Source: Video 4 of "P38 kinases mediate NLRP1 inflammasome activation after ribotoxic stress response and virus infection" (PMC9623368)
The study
The authors use human cell lines carrying fluorescent reporters to ask which stresses, drugs and viruses make the sensor NLRP1 assemble inflammasomes, and which signalling steps are involved. Inflammasome assembly gathers the adaptor ASC into one large speck per cell.

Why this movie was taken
It is one of a set of live recordings of the same reporter cells under different treatments (DMSO, talabostat, anisomycin, lactimidomycin). Here immortalized human N/TERT-1 keratinocytes received 2 µM lactimidomycin, an antibiotic that blocks polypeptide translocation at the ribosome. Green is C1C-EGFP, the caspase-1 CARD fused to EGFP: diffuse in resting cells, recruited to an ASC speck if one forms. Red is propidium iodide in the medium, a dye that stains cells whose plasma membrane has become permeable. Grayscale is phase contrast. Single panel, wide-field microscope, 20X objective, one image every 20 min for 20 h; the clock shows hh:mm after stimulation. No scale bar is visible in the frames shown.

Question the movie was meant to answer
Do the reporter distribution, membrane integrity and appearance of the keratinocytes change after lactimidomycin, and if so when and in which cells?

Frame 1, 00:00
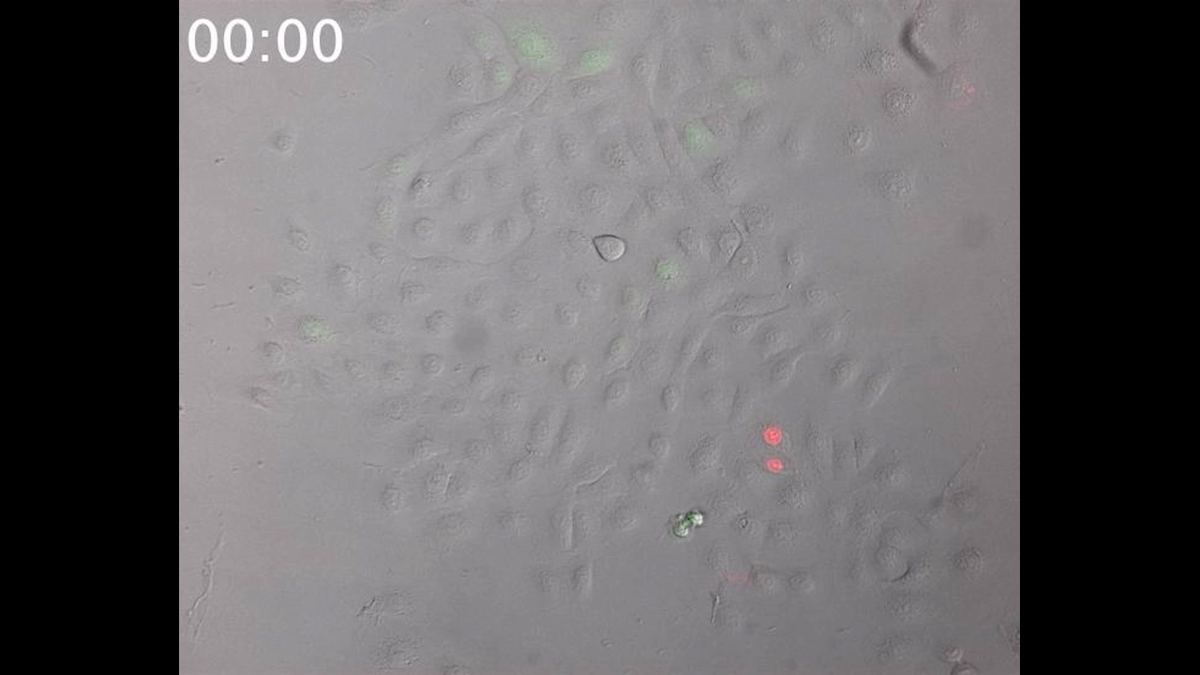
These keratinocytes, the main cell type of the epidermis, carry NLRP1 as a cytosolic alarm. From other work, an NLRP1 that is activated by N-terminal degradation frees a C-terminal fragment, which nucleates ASC into a single speck. Caspase-1 docks there through its CARD, then cleaves gasdermin D, whose pores open the plasma membrane. Ribosome stalling and collision can feed into this route through the kinase ZAKα and p38, which phosphorylate NLRP1 (PMC10465324). Lactimidomycin halts translocation, so the experiment asks whether this kind of ribosome block is enough to trigger the alarm. It should also deplete short-lived proteins, so death without a speck would be possible too.

At time zero the culture is at rest. Most cells are flat, spread and adherent in a loose sheet, with nuclei visible in phase contrast. C1C-EGFP is diffuse in the minority of cells where it is bright enough to see, and no spread cell shows a compact speck, so expression varies but inflammasomes are not evident. Two neighbouring cells have propidium iodide-filled nuclei; they were probably damaged before the drug could act and set the background. A refractile clump of rounded, EGFP-bearing bodies takes up no dye and could be a dividing cell or a dying one. One other rounded, phase-bright cell also excludes the dye, so it is intact, perhaps loosely attached or entering mitosis.

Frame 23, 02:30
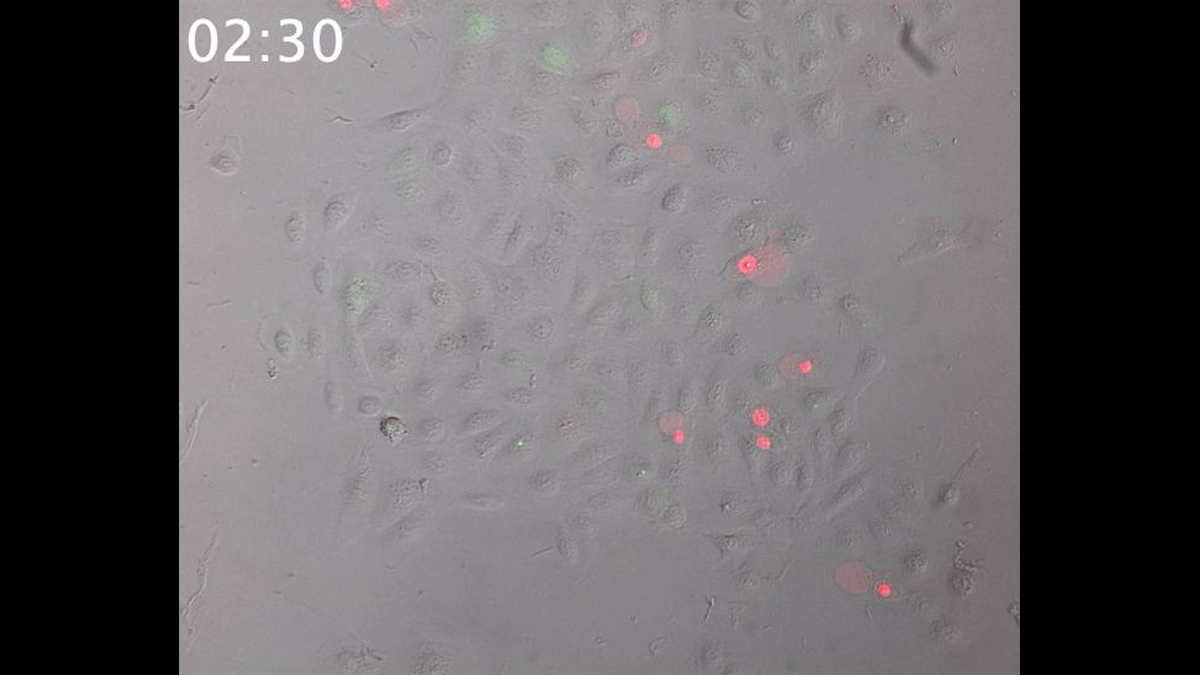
The keratinocytes have begun a lytic death that fits pyroptosis, and the first inflammasome-like specks have appeared. For about the first hour the sheet still behaves normally. The EGFP-bearing clump settles into two spread daughters by 00:20, and the other round cell cleaves by 00:30 and respreads by 00:50, so cells already in mitosis finish dividing under the drug.

At 01:10 one cell near the centre of the sheet admits dye, and by 01:40 its nucleus is bright inside swollen, ballooned membrane. More cells follow by 02:00 and 02:30. One stains faintly before its nucleus fills and its membrane balloons, so permeability rises over tens of minutes. The lag probably covers stress signalling and NLRP1 activation, which this movie does not report.

By 02:30 C1C-EGFP forms compact points in two cells that still exclude the dye, suggesting caspase-1 recruitment to ASC before lysis. Specks are not resolved in the early lysing cells, perhaps because of low expression. Bright diffuse reporter cells remain intact, so the response is asynchronous.

At 02:30 a different response starts: one granular cell in the lower left of the sheet suddenly rounds and blebs without taking up dye, which looks apoptotic.

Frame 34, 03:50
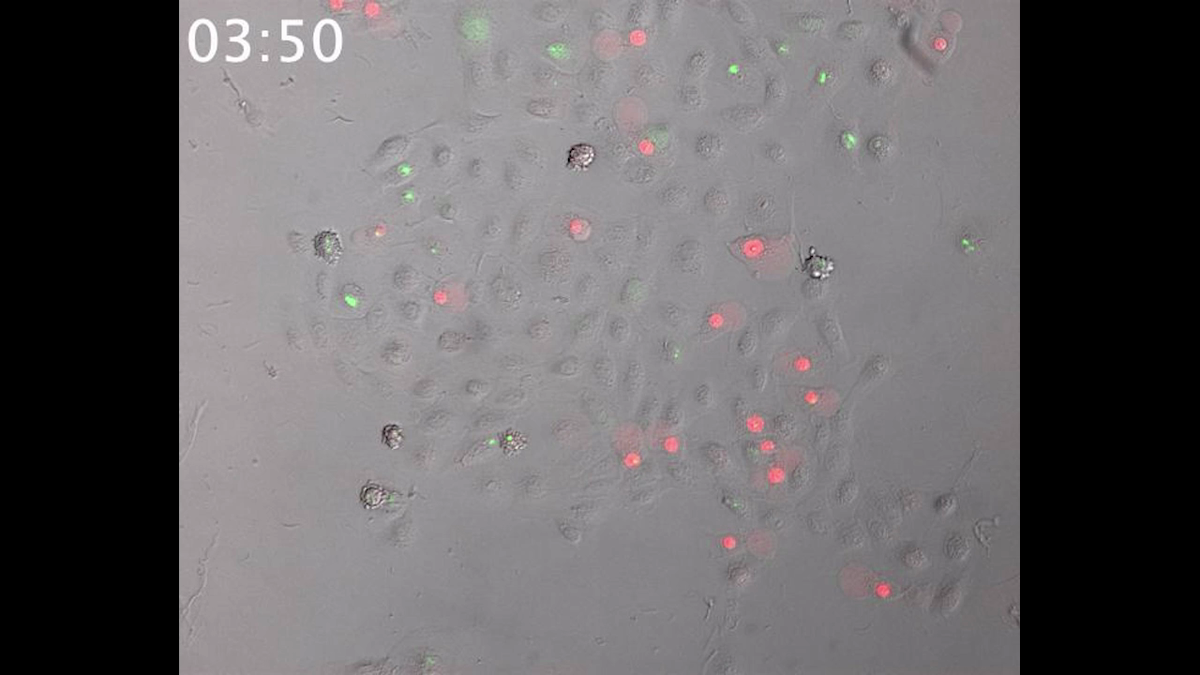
Inflammasome assembly is spreading while about ten more keratinocytes fill with propidium iodide, and single cells now link the two. One of the two speck-bearing cells at 02:30 begins taking up dye by 03:00 and soon balloons with a bright nucleus. A second cell shows a faint C1C-EGFP point before strong dye entry. This order fits caspase-1 docking on ASC, then gasdermin pores, though neither ASC nor gasdermin is imaged.

In several bright reporter cells, diffuse C1C-EGFP collapses into one compact focus within a frame or two, as expected for self-propagating CARD assembly. Many of these cells still exclude dye at 03:50, some 30 to 70 min later. The reporter's CARD may compete with caspase-1 for ASC and blunt pyroptosis, but delay alone could explain it.

The contraction that started in one cell at 02:30 becomes a second pattern: from 03:20 others retract, round up and bleb without strong dye entry, making about six by 03:50. They include the other cell that had a speck at 02:30, which keeps its focus. They look apoptotic, perhaps through caspase-8 at ASC. A route without the inflammasome is also possible: in UVB-treated N/TERT-1 cells, ZAKα drives NLRP1-dependent ballooning first and a later, JNK-dependent apoptosis (PMC11671030). A few reporter cells remain diffuse, so the response is still asynchronous.

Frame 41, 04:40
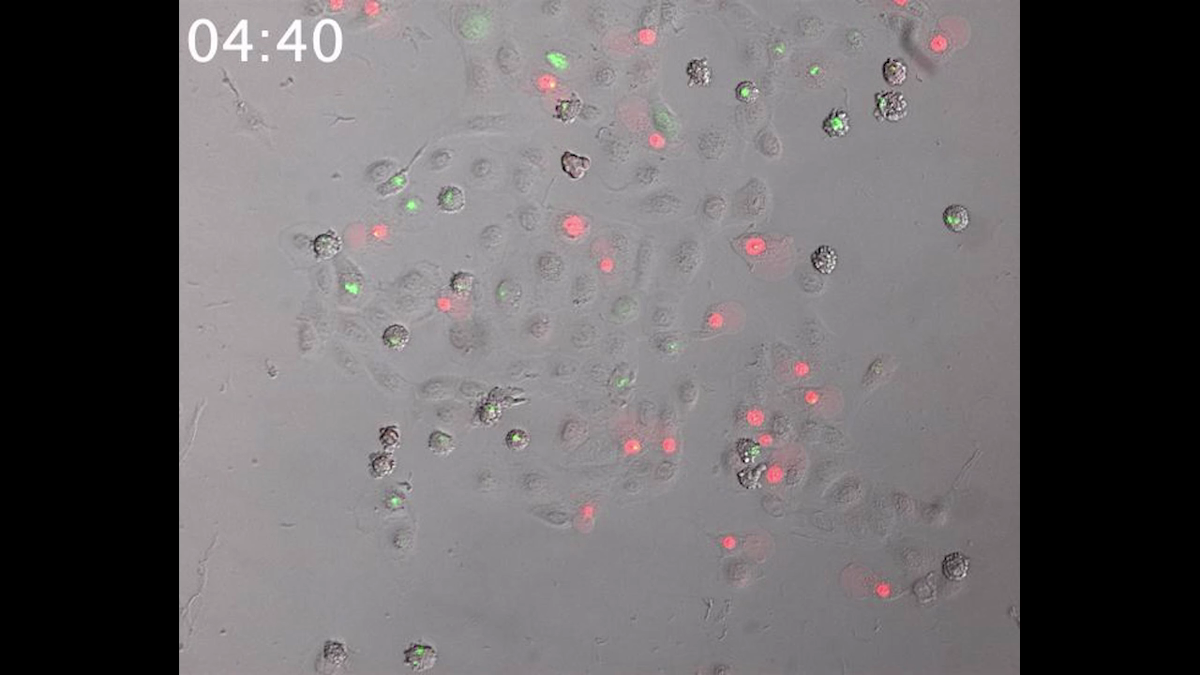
Death with an apoptotic look now outpaces lysis. Rounded, blebbing keratinocytes rise from about six to more than twenty, while only a handful of cells newly fill with propidium iodide. Individual cells let go of the substrate within one or two frames, then bleb, and some settle into compact spheres. Actomyosin contraction driven by caspase-cleaved ROCK1 probably powers this, though caspase activity is not imaged.

Several cells that already carried C1C-EGFP foci at 03:50 take this route and still exclude dye, so their specks were not simply awaiting prompt lysis. Reporter competition could divert ASC signalling toward caspase-8. However, other blebbing cells show no clear focus, so ribotoxic stress or loss of short-lived survival proteins such as MCL-1 may also contribute.

The pyroptosis-like route remains open: near the upper edge of the sheet, a cell with an EGFP point fills with dye by 04:20. Some diffuse reporter cells, including one beside a lysed neighbour, remain intact, so neighbouring lysis does not promptly trigger assembly.

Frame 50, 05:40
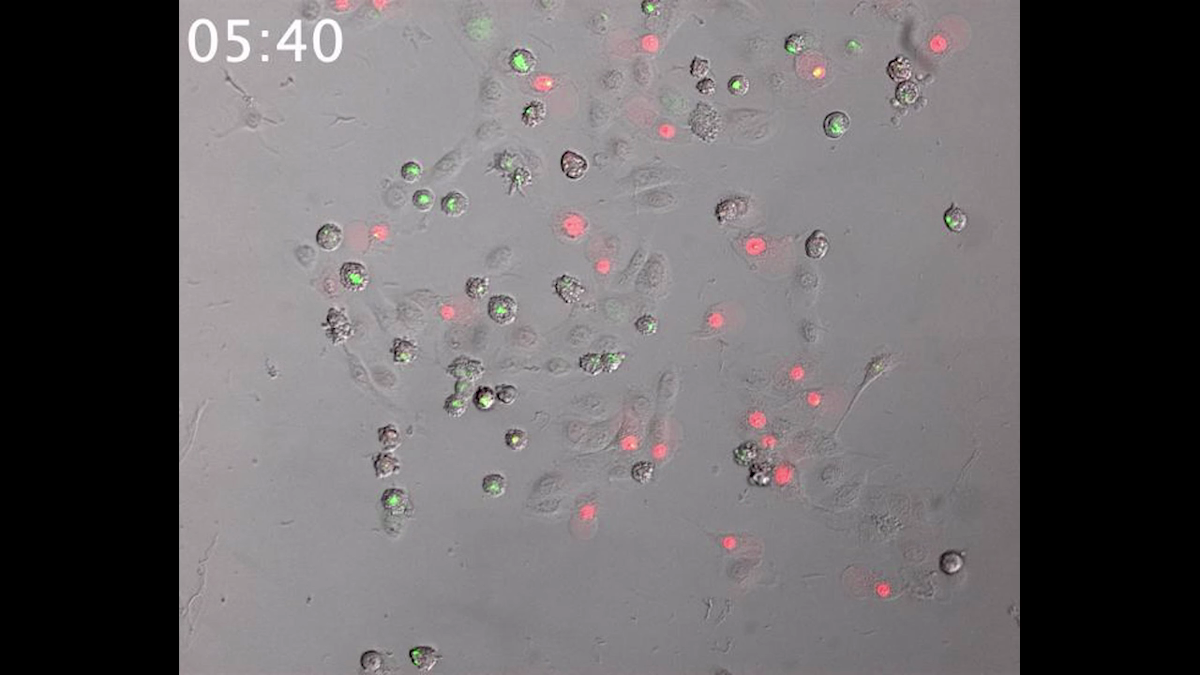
Detachment and blebbing have become the commonest way for these keratinocytes to die. Rounded cells have roughly doubled to more than forty, while only one clear new lysis appears: near the top of the sheet, a cell that carried a C1C-EGFP focus at 04:40 fills with propidium iodide by 05:20. Its focus persists after the membrane opens, as expected for a stable ASC-caspase-1 assembly.

Focus formation and rounding are close in time in some cells. One mid-sheet reporter cell gathers C1C-EGFP between 04:30 and 04:40 while its edges are already drawing in, blebs by 04:50, and stays an irregular blebbing mass. Its neighbour, which already had a focus by 03:50, bleb-contracts at 04:50 and is a sphere by 05:00. Several other spread cells with foci also round up. This is compatible with ASC-driven apoptosis, through caspase-8 or limited caspase-1 activity, but other cells bleb without a visible focus. A parallel ZAKα-JNK route, which kills N/TERT-1 cells by apoptosis even without NLRP1 after UVB (PMC11671030), could produce the same timing.

Blebbing subsides in some older rounded cells, leaving smoother spheres that still exclude dye an hour or more later. Their contraction has probably run down before secondary necrosis. The response remains far from complete: about as many cells are still spread as have rounded, including diffuse reporter cells.

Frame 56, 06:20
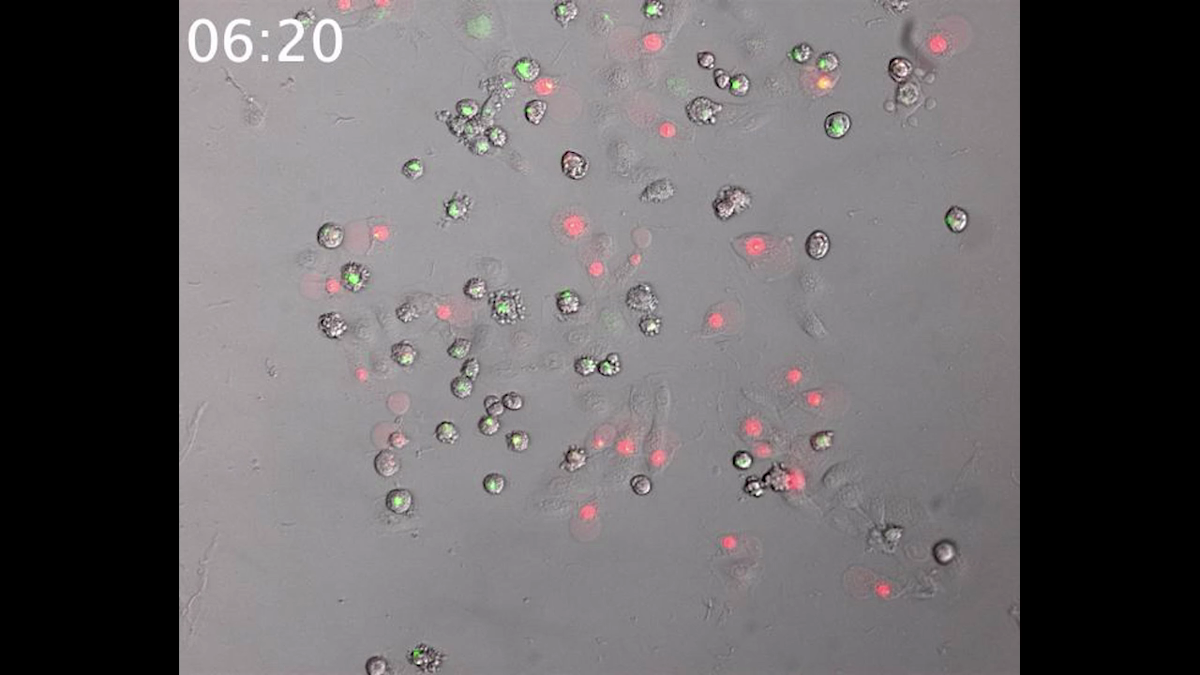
Lysis has picked up again alongside the apoptotic-looking deaths, so the keratinocytes have not switched wholesale to one program. About five cells newly take up propidium iodide strongly, against one in the previous interval. A spread, elongated cell in mid-sheet stains by 06:10 and has a membrane balloon by 06:20, the form seen in the early pyroptosis-like deaths, although no focus is resolved in it.

Meanwhile more adherent cells contract. A chain of elongated cells in the upper sheet shortens into a taut strand by 06:10, then breaks into a blebbing cluster containing C1C-EGFP foci. A long-tailed cell rounds and recoils toward its remaining attachment, consistent with strong actomyosin tension.

One mid-sheet cell was already blebbing before its EGFP focus became obvious, so blebbing without a visible focus does not rule out ASC assembly; rounding may also concentrate signal. Many older spheres still exclude dye, and a few spread reporter cells stay diffuse.

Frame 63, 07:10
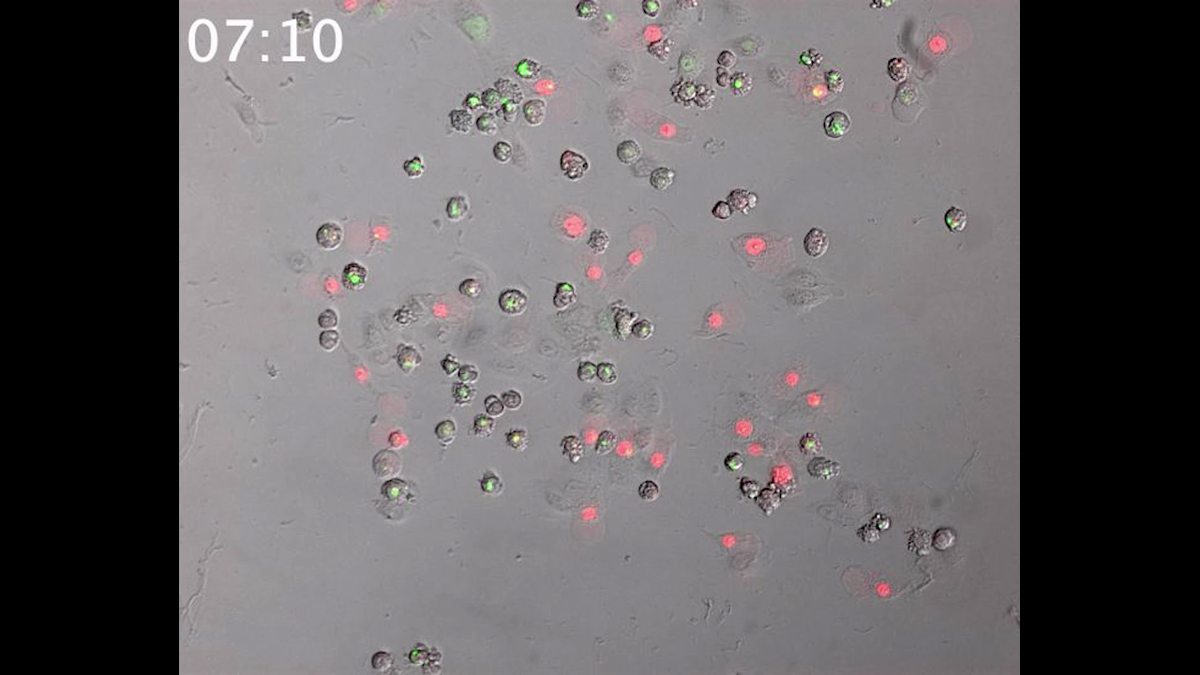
Apoptotic-looking contraction is again the main new event, and no further keratinocyte clearly starts to take up propidium iodide. The late rise in lysis was therefore a brief cluster, not a lasting shift. Several of the remaining spread cells round or bleb in the upper and lower sheet, although roughly thirty are still adherent.

One cell among the lysed cells in the lower mid-sheet gives a useful sequence. Small C1C-EGFP points appear by 06:30, the cell contracts by 06:40, and it blebs by 06:50 to 07:00 without filling with dye. Here reporter clustering precedes full rounding, so concentration by shrinkage is unlikely to explain it all. This supports ASC assembly feeding an apoptotic route, though caspase activity remains unmeasured.

Older dying cells progress: two strongly blebbing cells with foci become smoother, dye-excluding spheres, probably as actomyosin contraction fades. Other contracted masses separate into two rounded bodies, either apoptotic fragments or neighbours coming apart. A mid-sheet reporter cell stays diffuse beside a blebbing neighbour, so contact with a dying cell has not triggered its alarm.

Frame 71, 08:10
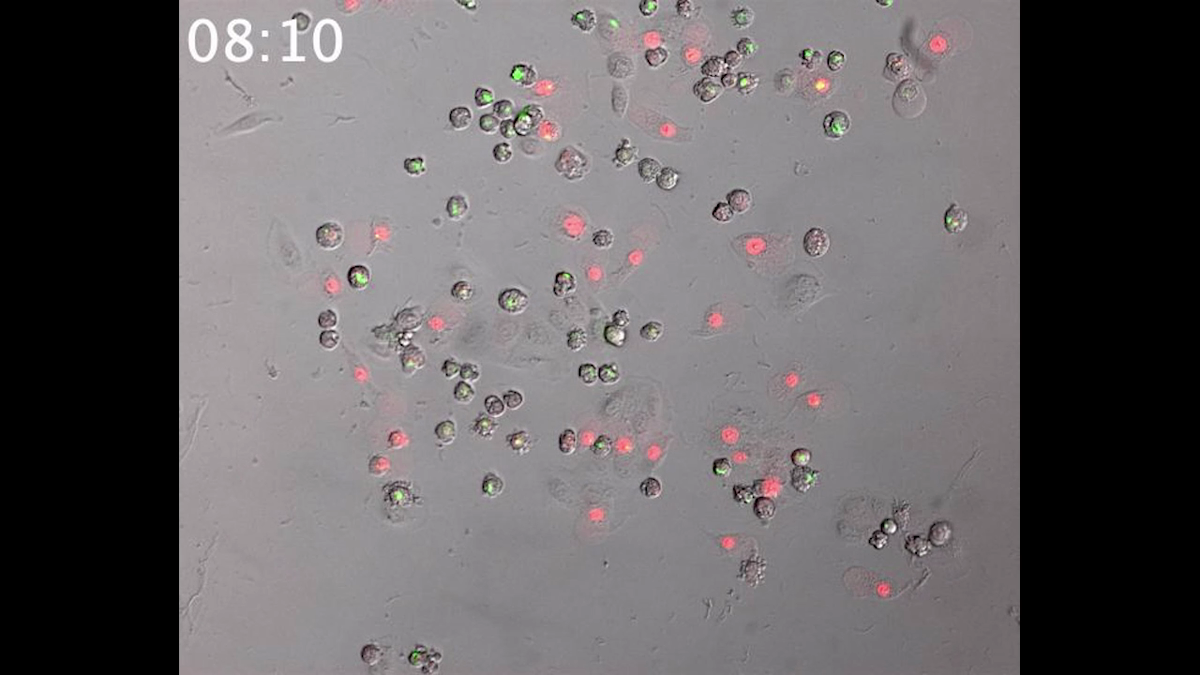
Both death routes continue, and lysis has restarted on a small scale: about three keratinocytes newly take up propidium iodide. One sits beside the upper cluster and stains by about 07:40. Another, a spread reporter cell near the upper edge that was still diffuse, stains from 07:40 to 08:00 without a clearly resolved focus, and its diffuse C1C-EGFP fades as the dye enters, as expected if unassembled reporter leaks through the open membrane. The third had been a smooth, swollen, dye-excluding body in the lower sheet, so it may be finishing slow pyroptosis or undergoing secondary necrosis. An upper spread cell is now smooth and ballooned without strong dye, perhaps nearing rupture.

Contraction also reaches late holdouts. A spread cell beside a lysed neighbour in the lower sheet becomes a blebbing mass by 08:10, and a diffuse reporter cell at the upper edge retracts to a tail by 07:40 and withdraws as a blebbing body by 07:50. The mid-sheet reporter cell beside a blebbing neighbour is partly covered as that neighbour rounds into a phase-bright sphere, yet its C1C-EGFP stays diffuse to 08:10, after about an hour of contact.

Most older spheres still exclude dye. A few spread cells at the left margin still change shape, consistent with a working cytoskeleton.

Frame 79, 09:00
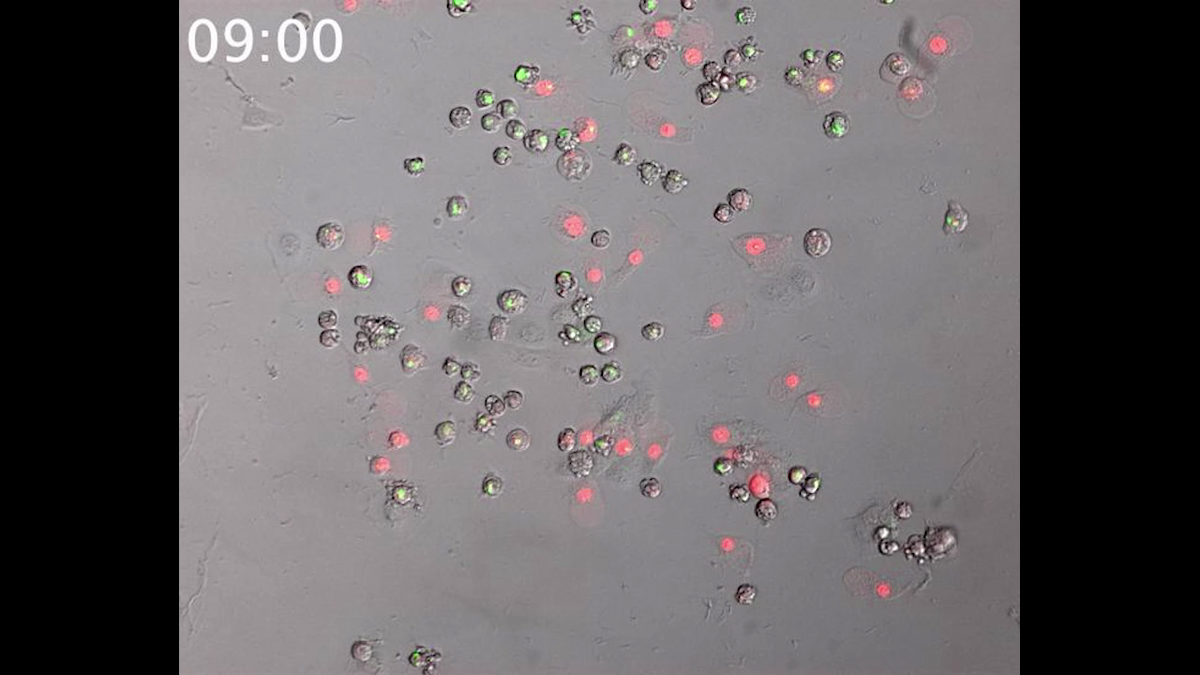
The last adherent keratinocytes are being cleared mostly by contraction, with only one clear new lysis. In mid-sheet, two adjoining spread cells detach in turn: one blebs by 08:30 and its neighbour rounds by 08:50, while a third stays flat. Neither shows a clear C1C-EGFP focus, so low reporter expression or a speck-independent ribotoxic route could explain them. The sequence could reflect lost cell contacts or simply similar timing. Nearby, a granular spread region draws up into blebbing bodies with concentrated EGFP, and spread cells near the top and in the lower sheet also round up.

Swelling precedes membrane failure in a ballooned cell near the upper right edge, which excluded strong dye at 08:10 and stains by 09:00. This fits slow pyroptosis or secondary necrosis. Another cell changes from coarse blebbing to a smooth, swollen sphere with only weak dye, suggesting failing volume control or weakening cortical tension before full permeabilization. Most older spheres remain dye-excluding.

